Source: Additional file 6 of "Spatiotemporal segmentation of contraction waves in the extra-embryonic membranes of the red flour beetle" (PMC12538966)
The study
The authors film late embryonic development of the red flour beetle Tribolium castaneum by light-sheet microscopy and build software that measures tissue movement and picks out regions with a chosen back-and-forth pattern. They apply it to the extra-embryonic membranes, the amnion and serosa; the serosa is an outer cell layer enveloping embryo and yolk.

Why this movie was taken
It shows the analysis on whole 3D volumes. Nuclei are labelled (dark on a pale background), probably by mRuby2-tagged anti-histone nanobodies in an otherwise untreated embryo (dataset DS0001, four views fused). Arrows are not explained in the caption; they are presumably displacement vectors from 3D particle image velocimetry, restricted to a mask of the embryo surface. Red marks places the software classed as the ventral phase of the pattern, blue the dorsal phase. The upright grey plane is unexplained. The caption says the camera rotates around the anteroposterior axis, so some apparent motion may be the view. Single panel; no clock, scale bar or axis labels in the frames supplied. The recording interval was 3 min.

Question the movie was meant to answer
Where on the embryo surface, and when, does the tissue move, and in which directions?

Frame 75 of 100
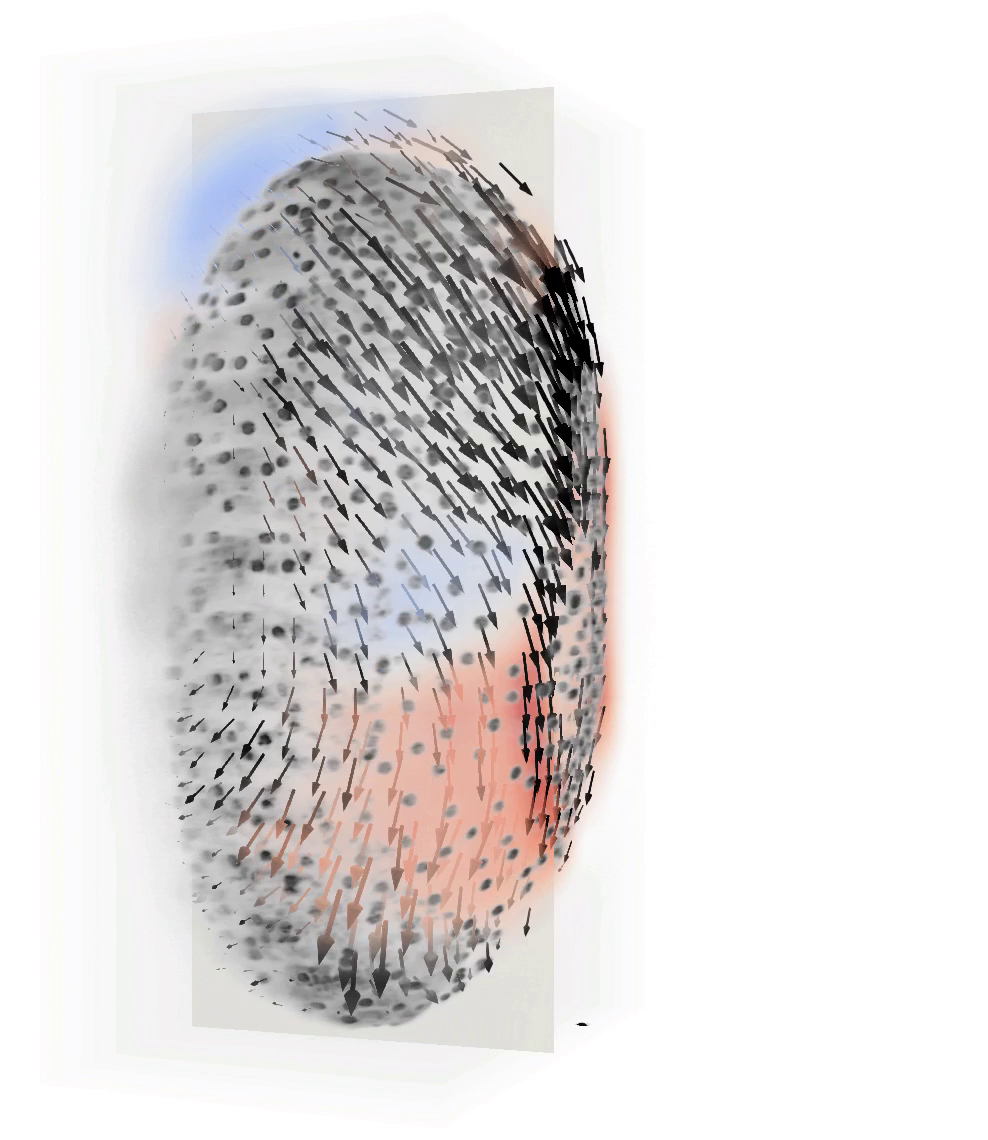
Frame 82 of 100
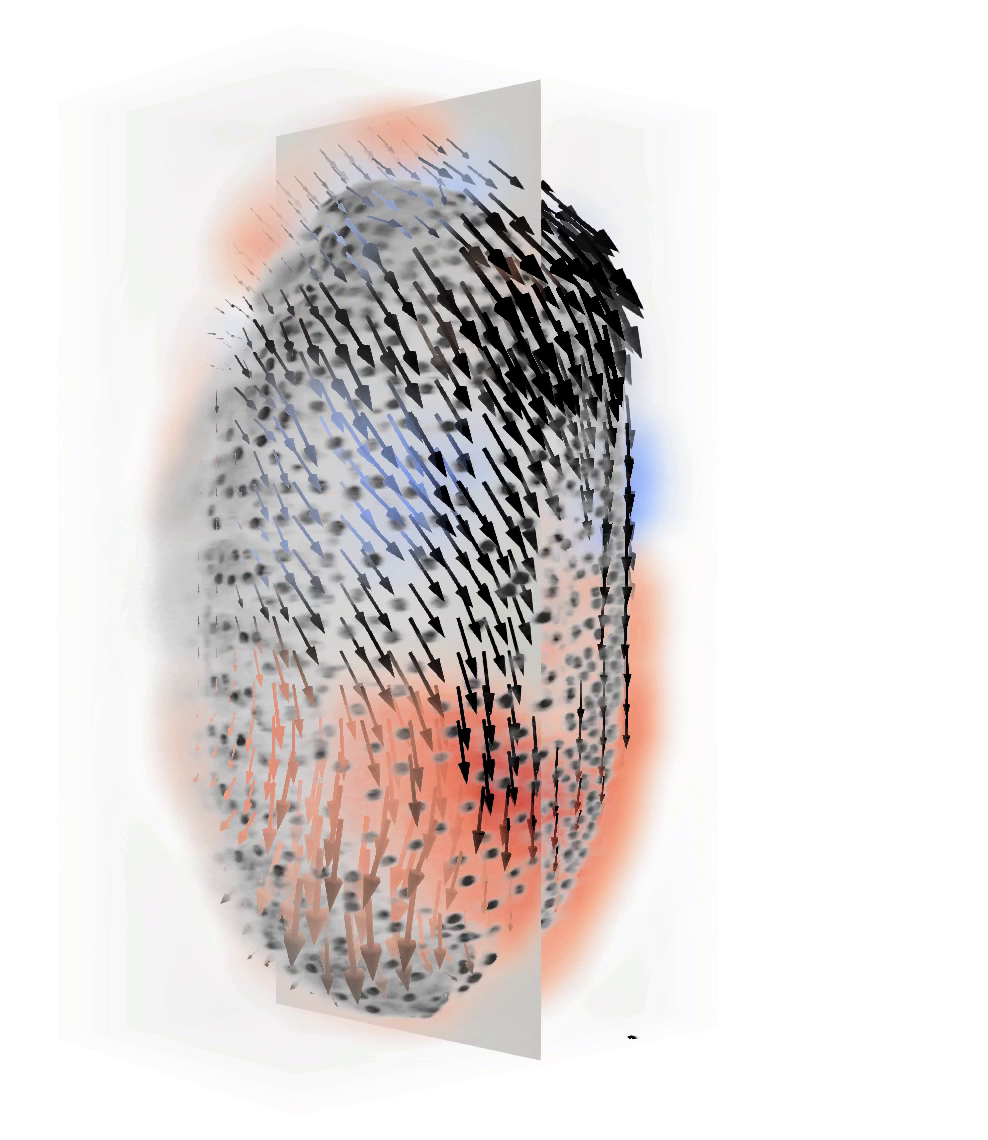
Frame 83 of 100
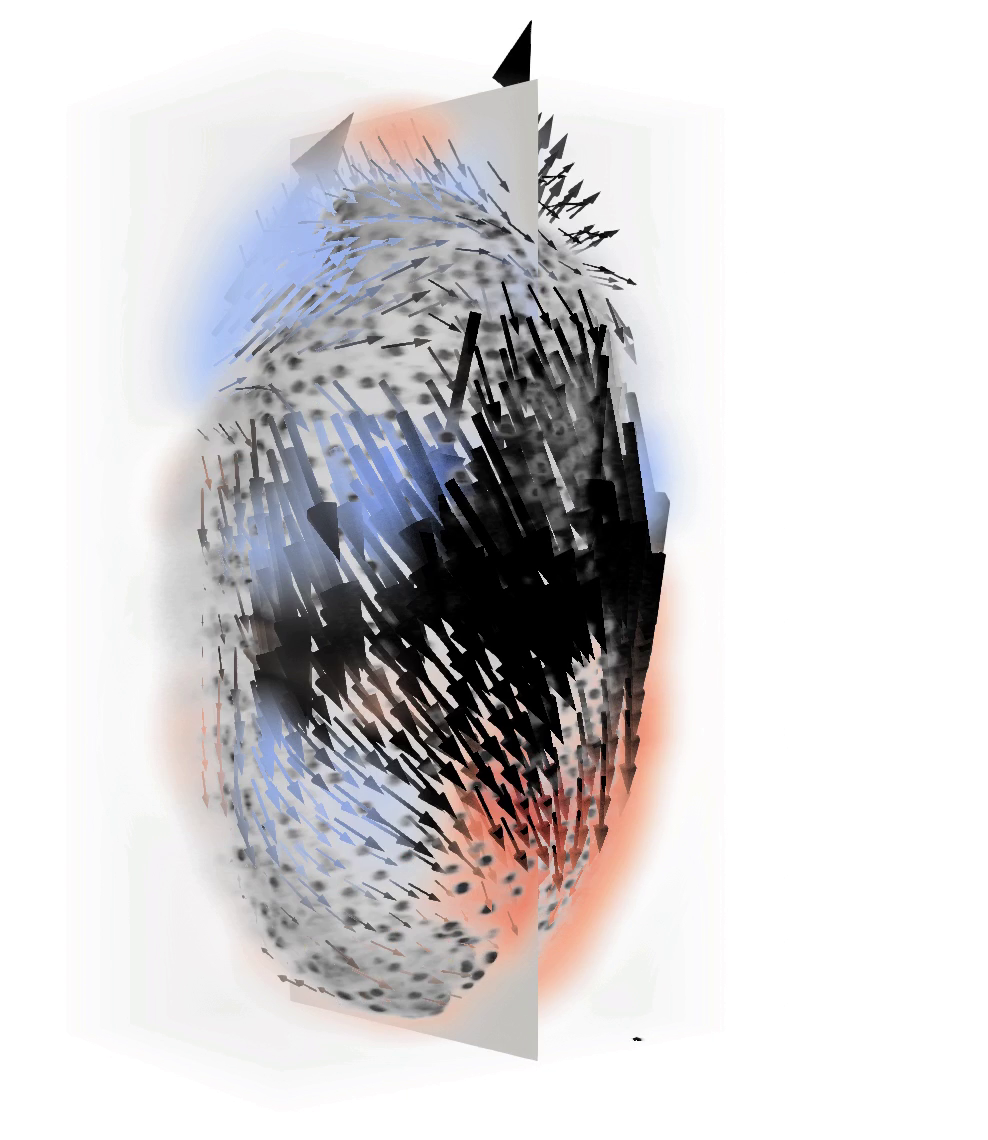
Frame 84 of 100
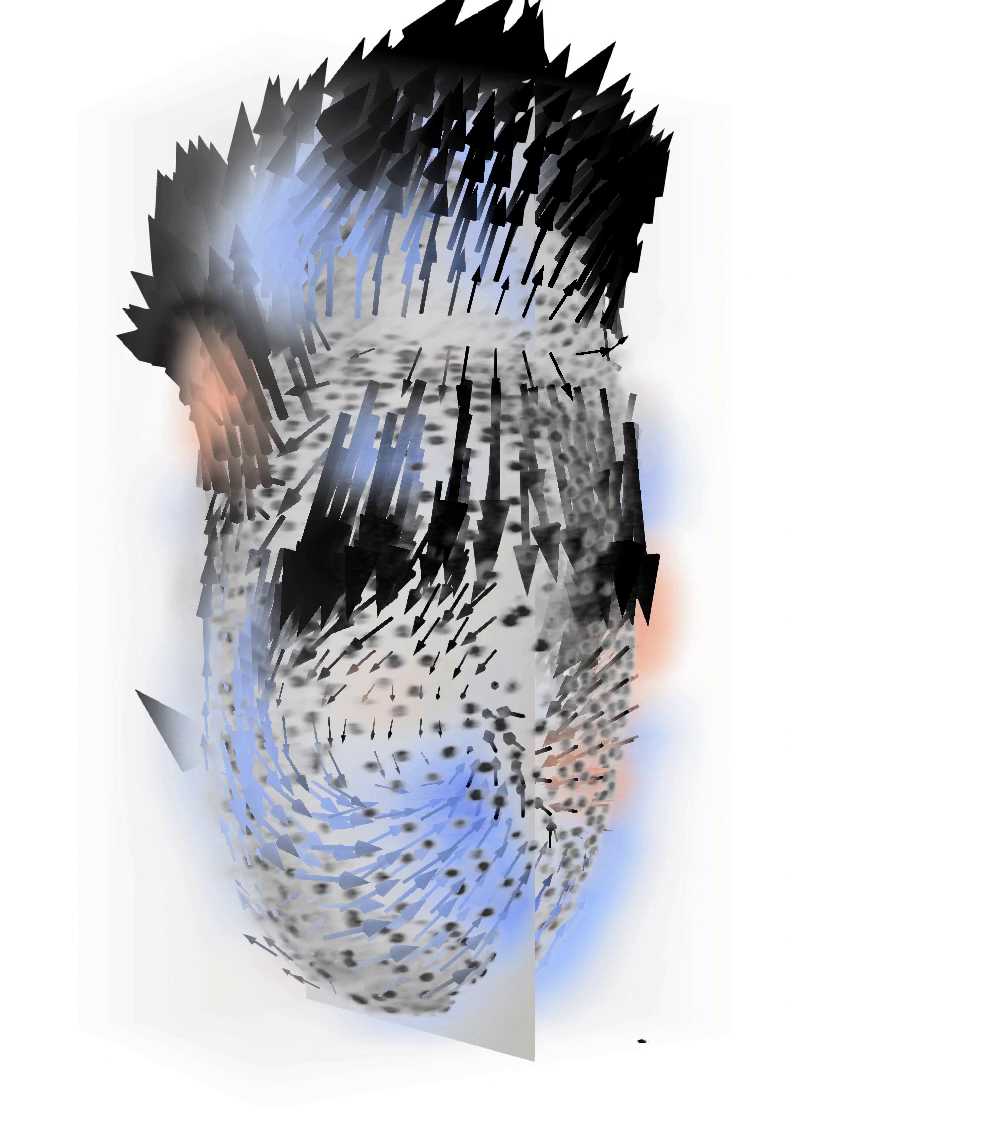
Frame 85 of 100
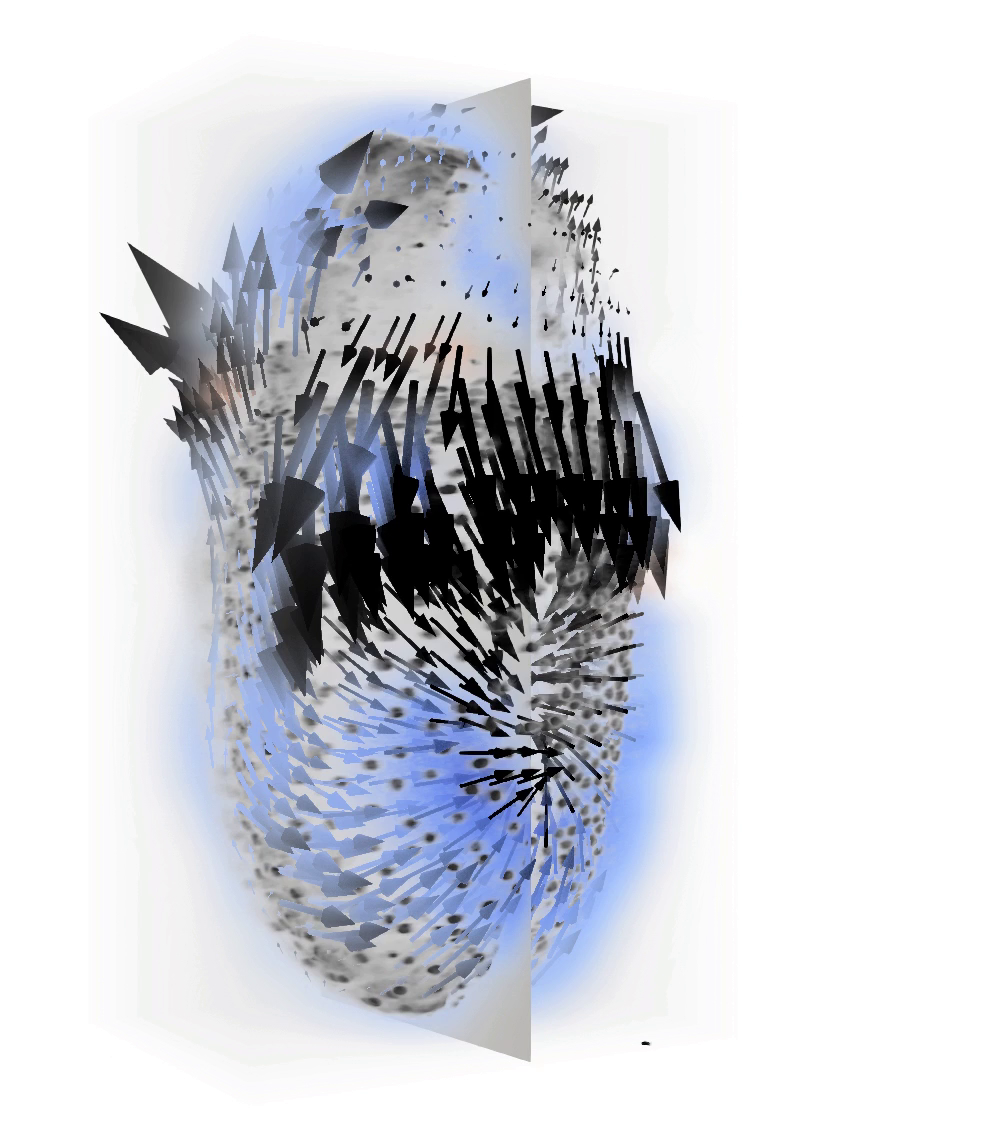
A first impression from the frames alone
The anterior sheet behaves like a ratchet while the posterior still oscillates. Seen: the posterior flank keeps alternating between ventral strokes and dorsal returns. The anterior flank surges dorsally and tailward around frames 69, 75 and 82 and slips back little between surges, so the front of the embryo retreats in steps. The same sheet therefore seems to change from reversible to retained deformation at one end only. Inference: stepwise actomyosin contraction with stabilisation between pulses, known in other epithelia, could tighten the cover before it opens. Loss of resistance from a torn amnion beneath is an alternative.

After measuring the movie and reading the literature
Beetle egg membrane tightens in steps before tearing
In the one beetle embryo filmed, the head end was drawn back from its original position in two abrupt, held steps during the 40 minutes before the surrounding membranes tore, and moved forward again within about 12 minutes of the tear.

What could not be tested comes first: every movie here shows one embryo, and no marker reports tension, myosin, adhesion or the amnion. The mechanism is therefore open.

Before hatching, the beetle embryo sheds two covers, the amnion and the serosa. Waves sweep these covers back and forth. The first reader saw the front advance and hold while the rear still swung. I measured the same embryo in fixed-view raw projections, because the rotating movie is a poor ruler.

The motion is real. The front outline is still until timepoint 69, jumps 15.6 um back in one three-minute frame, creeps to 23 um, jumps again at 75-77 and reaches 37 um. The rear pole stays put. All 15 of 15 anterior rows of nuclei move tailward in both steps and remain net tailward in the intervals after them. Both rear flanks still stroke ventrally 4-9 um and return 9-13 um in both waves.

The contrast between front and rear is weaker than claimed. Only two of three surges move the tip. The front already kept 2-9 um in each of three earlier waves, although it recoiled partly in wave 2 in all three groups. All three dorsal segments shorten: 21% in front, 12% in the middle, 15% at the rear, with 1-2 um of re-lengthening in between. The rear dorsal tissue hardly recoiled along the egg in wave 4. This is a large, graded amplification, not a switch at one end.

When the cover tears at 83-84 the front returns to its earlier level within about 12 minutes, and head and leg landmarks end forward of their starts. This favours a closed, tense cover squeezing the embryo. It does not prove elasticity: the head may simply reach the eggshell, or extend actively. An early amnion tear fits poorly, since the published delay to the serosa is minutes and here it would be about 39. Muscle fits poorly because published twitches come after rupture. The decaying first step suggests that the cap let go of the shell; that is inference. The two steps fall at different phases of their waves, so locking to the wave is not established.

The source paper plots surge speed at a head position and calls the peaks sporadic (Fig. 1C). I opened all five figures and all four other movies. The text I read does not describe held displacement, head retreat or rebound. The nearest opened work describes squeezing of the abdomen after rupture. What remains new is a held, two-step retreat of the head before rupture, n = 1. Six searches found no report of it, but other papers and their videos may show it. Next: track the front outline in DS0002-DS0009 against wave timing.

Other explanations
(1) Early amnion tear removes resistance. For: abrupt onset; the amnion is known to break first. Against: the serosa follows within a few minutes in PMC4786423, here about 39 min later. No amnion marker, and the ventral view could not decide. About 0.15.

(2) The embryo shortens its own head by muscle or posture, membranes follow. Against: forward motion begins exactly at rupture; published twitches come after serosal rupture (59.7 versus 52.1 h, PMC4117572); dorsal membrane segments shorten too. For: an active forward extension after rupture would also explain the return. About 0.1.

(3) Steady tension with stepwise loss of adhesion, waves only incidental. Fits step 1 and the differing wave phase; fits step 2 less well, as it builds over three frames (2.8, 6.0, 11.9 um/frame). About 0.3 as part of the cause; overlaps with the favoured reading.

(4) Camera, registration or bad-vector artefact. Some giant arrows outside tissue are spurious, but fixed views, stable rear pole and 3 of 3 agreeing views exclude it for the steps. Below 0.02.

(5) Light damage or mounting. Not excluded in one embryo. About 0.05.

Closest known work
Nearest opened: PMC4786423 (passages). Amnion ruptures in an anterior-ventral cap, serosa minutes later; serosal contraction then squeezes the abdomen off the eggshell. Same: membranes squeeze the body away from the shell. Left as new: squeezing of the head before rupture, in two held steps, in one embryo.

PMC3828757 (opened; passages): rhythmic waves across the dorsum in early dorsal closure. Differs: after serosal withdrawal has begun.

PMC4117572 (opened; passages): serosal cuticle adheres to the vitelline membrane; staging of rupture and twitching. No pre-rupture retreat in the passages seen.

PMC4445457 (not opened, abstract opening): fly contractile pulses may or may not be ratcheted between pulses. Same logic at cell scale.

PMC4656187 (not opened, abstract opening): fly amnioserosa contracts progressively with pulses of 1.5-6 min. Here the waves are about 30 min apart.

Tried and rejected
Arrow lengths and the rotating view were not used for measurement. The first outline measure was clipped by the timestamp crop and redone. Widths and projected areas were contaminated by neighbouring panels and not used. Amnion state at t=68-71 could not be judged, as both layers share the label. The two-zone reading (front retained, rear reversible) was rejected. Segment lengths are projected and rest on three seeds per row, so curvature affects them. The most anterior dorsal row (85) moves less than its neighbours, perhaps from head signal, and was kept in the counts.

